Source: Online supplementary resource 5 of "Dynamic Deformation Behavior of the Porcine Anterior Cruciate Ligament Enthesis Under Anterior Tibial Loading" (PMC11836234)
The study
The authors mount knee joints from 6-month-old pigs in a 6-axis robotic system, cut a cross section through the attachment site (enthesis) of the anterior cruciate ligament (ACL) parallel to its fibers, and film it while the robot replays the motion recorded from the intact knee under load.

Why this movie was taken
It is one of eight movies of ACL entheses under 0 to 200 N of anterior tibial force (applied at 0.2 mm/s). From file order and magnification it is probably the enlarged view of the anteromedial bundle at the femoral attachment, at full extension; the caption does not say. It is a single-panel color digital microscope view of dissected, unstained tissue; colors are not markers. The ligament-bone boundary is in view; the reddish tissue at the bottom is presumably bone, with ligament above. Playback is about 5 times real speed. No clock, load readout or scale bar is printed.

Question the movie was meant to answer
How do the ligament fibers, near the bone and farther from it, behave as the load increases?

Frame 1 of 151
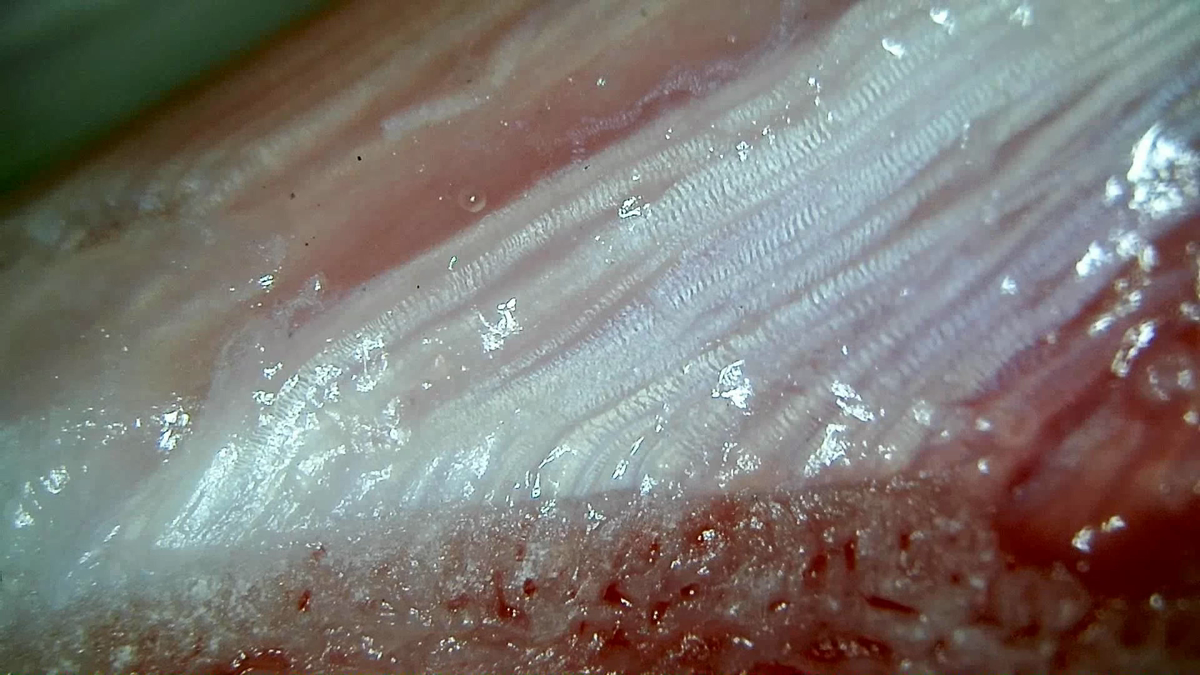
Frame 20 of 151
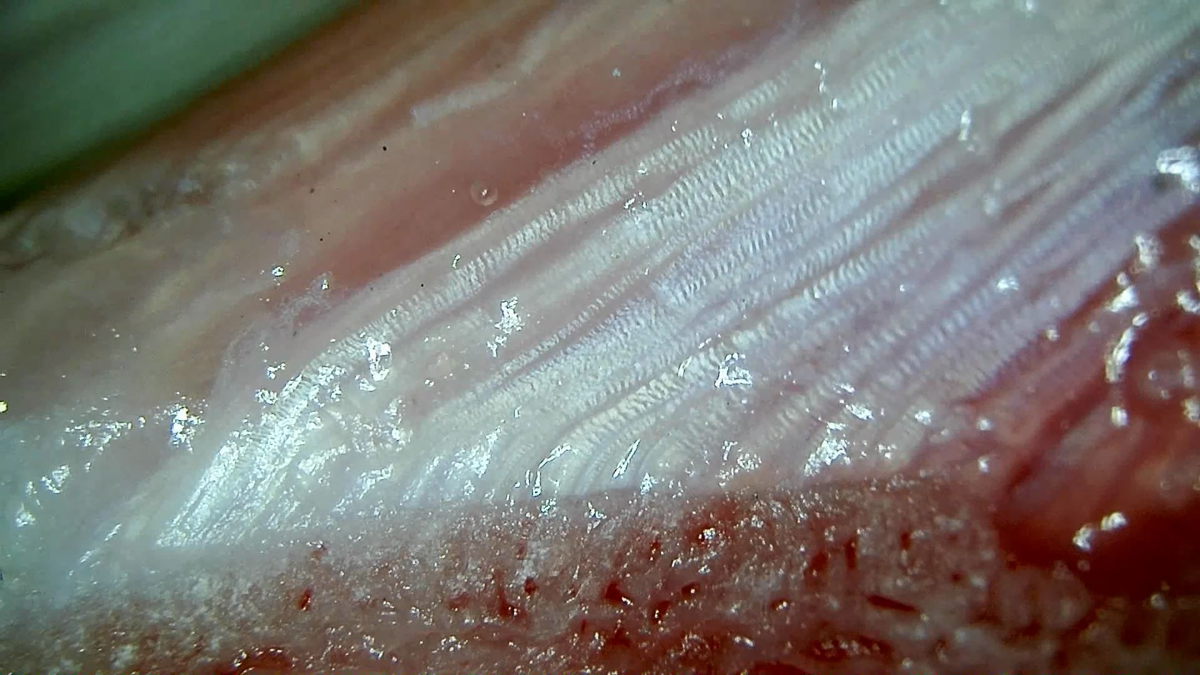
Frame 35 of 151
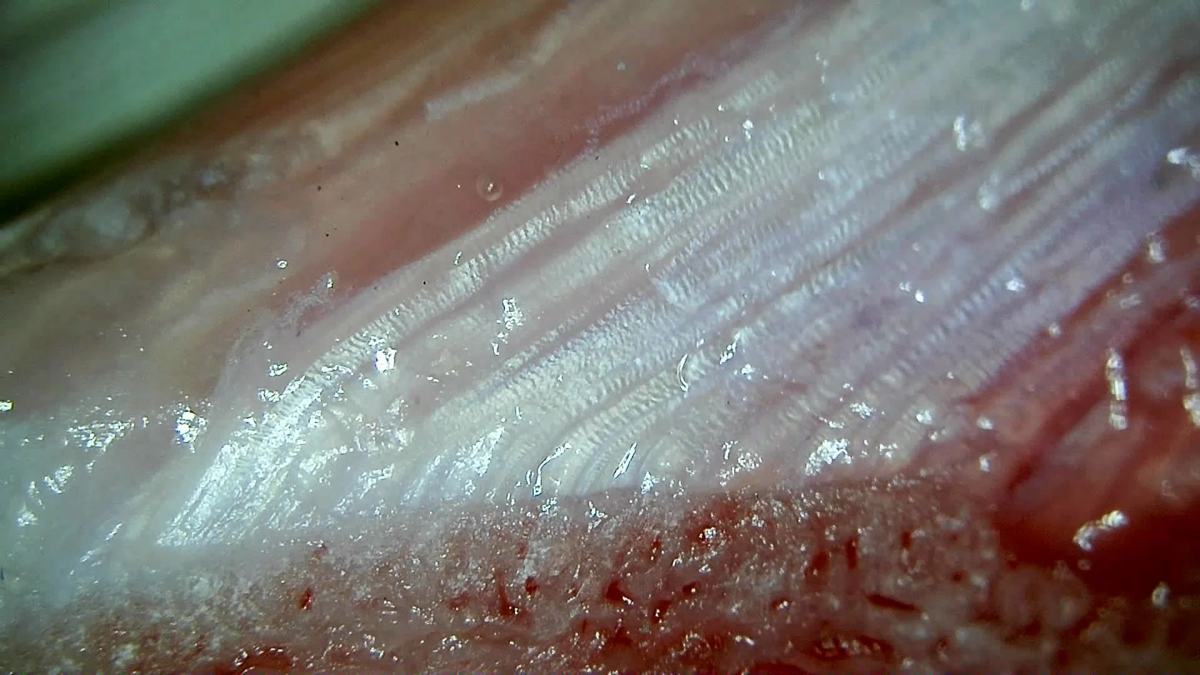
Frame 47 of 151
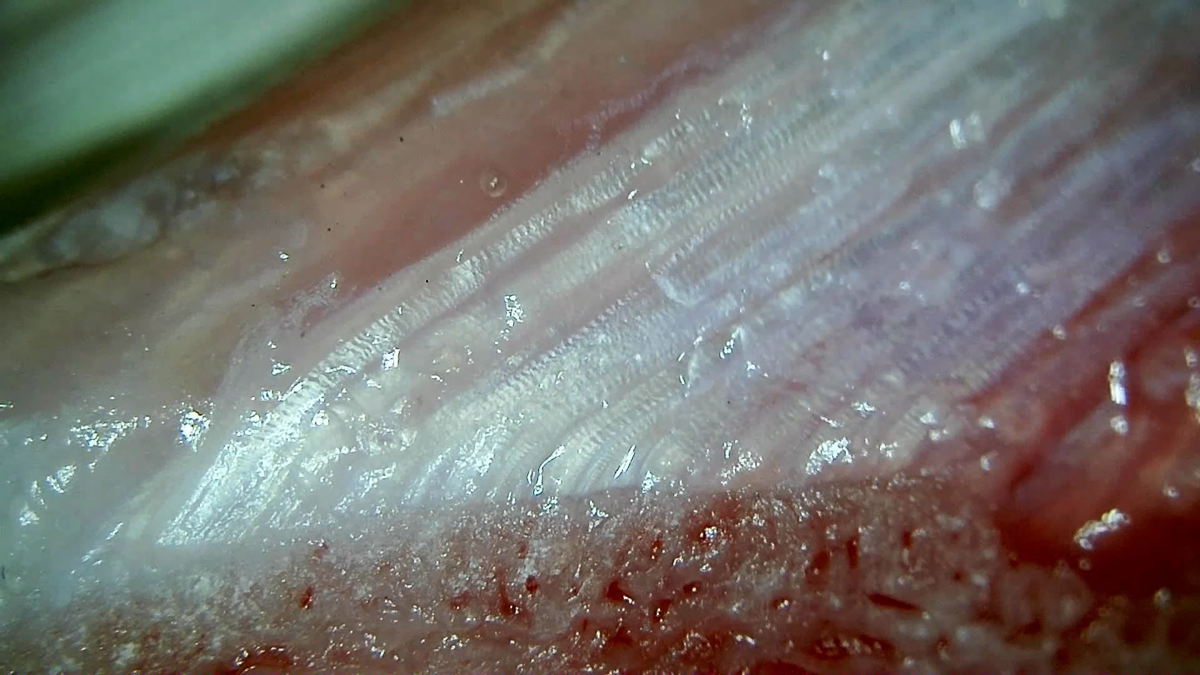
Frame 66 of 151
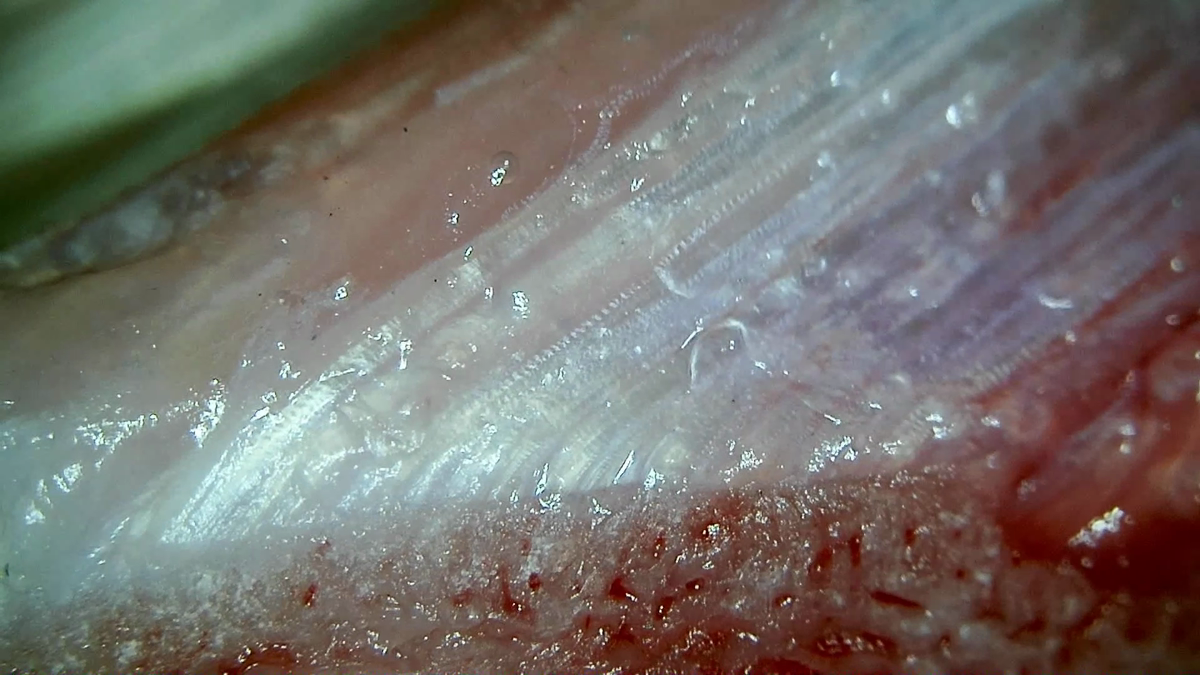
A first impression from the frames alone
The bend at the insertion straightens in two phases: far fibers first, bone-anchored fibers later. The far fascicles steepen by about 5° up to about frame 66 while the bone is nearly still, then hold their angle. The bone-anchored parts do most of their leaning after frame 47, reaching 10 to 12° by frame 141. The outer bend falls from about 26° to 9° (angles from the notes). One steady rotation of the whole ligament would not give this order. Inference: slack is taken up away from bone first, and the stiffer, fibrocartilage-supported segment rotates only once tension reaches it. Late leaning could shift the insertion from mainly tension toward added shear or compression at the junction.

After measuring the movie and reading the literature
Far ligament fibers turn before their bone-anchored roots
In one pig knee filmed under load, the knee ligament's fibers away from bone lift a few degrees first and their roots at the bone lean over mostly later, so the bend between them shrinks; this order is clear in only 2 of 5 movies, and its cause was not tested.

What went against the finding comes first. Far-first order is clear in only 2 of 5 movies, this one and the posterolateral femur. The posterolateral tibia, a site with fibrocartilage, shows no lag. No load is recorded, so no mechanism could be tested. A structure-tensor measurement missed the far steepening, and the paper's five-knee mean has far fibers becoming shallower, not steeper.

Where the ACL meets the femur, its fibers leave bone steeply and bend to a shallower course. In this knee the bend opens from both sides, in sequence. Far fibers steepen 3-4 degrees by frame 65, while outer and middle roots have leaned only about 2; by frame 141 those roots have leaned 5.5-10.5 degrees. Far segments reach half their peak change at frames 31-55 and roots at 79-103, in 4 of 4 fascicles and in 12 of 12 chains after shifting the start points. The bend falls from about 22 to 9 degrees in the outer fascicle and from 13 to about 0 in the middle one; the size of the fall depends on hand-drawn chains. Bone rotates at most 0.2 degrees.

The finding needs correcting. In three of four fascicles the far fibers fall back about 2 degrees instead of holding. Leaning is graded from early on, with over a third of the outer root's regional turn done by frame 65. The inner fascicle is poorly determined, and bend zones of the middle and inner fascicles steepen 7-10 degrees, then reverse.

Early on, the ligament lifts away from almost still bone. After about frame 65 bone travels, reaching 51 pixels, and the ligament slides sideways and back down relative to it. The microscope stand is on the femoral side, so bone travel may mark real load bending the fixture, an inference. Slack uptake, then a change of pull direction with root bending resistance, fits best. 'Tension arriving later' is unsupported. Fibrocartilage as the cause is untested, and the anteromedial tibia, where the paper found none, shows a small lift and reversal too.

The paper plots both regions against load and says their difference is kept, using what appears to be this specimen as its example of maintained flexion. It does not report the sequence. Roots leaning under load were already described in work cited there, which I could not open. What is left as new is the order and the shrinking bend in one cut knee. Replotting the graphite-tracked angles specimen by specimen against ACL force would settle it.

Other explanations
1. Purely kinematic path: the replayed motion lifts, then slides, the far end and the root follows (about 30%). For: lift-then-reverse also in M7; order differs between movies. Against: here near and far turn in opposite senses, which needs some local bending.
2. Out-of-plane tilt, new tissue or fluid (about 10% as main cause, likely contributor). For: far blur, color change, late bone scale 0.982. Against: that scale is worth about 0.5 deg (inference); bone stays sharp to the end.
3. Fibrocartilage specifically delays the root: untested here. For: present at this site (Fig 7b). Against: posterolateral tibia, where the paper reports it, shows no lag.
4. Rigid bone rotation: excluded, <=0.2 deg.

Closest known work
Nearest opened: PMC11836234 (the source). Same: near and far angles against load, bend from fibrocartilage, crimp loss. Left as new: within one specimen, far-before-near order in 4 of 4 fascicles with opposite senses, and a bend that shrinks.
PMC4348375 (opened, keyword passages): human ACL fibers fold at the femoral attachment in flexion, orientation more complex there than in midsubstance; no time course.
Sevick et al. and Sartori et al.: root angle falls under load; known only through PMC11836234, not opened, not found. They could contain timing data.
PMC4943914: abstract opening only.

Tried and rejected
Fixed-box structure tensor: dominated by crimp and glints outside the outer root, and its root control was nonlinear. Edge tracing after frame 65 failed, residual 12-20 px. First dense tracking timed out, redone coarser (21). Rigid bone rotation rejected (12). No splice evident in frame differences (1). Chains shifted by +/-12 px: order held, sizes varied, most in the inner fascicle (near end -2.9 to -6.1; far end -0.1 to +4.4). No load or clock, so phases are in frames.

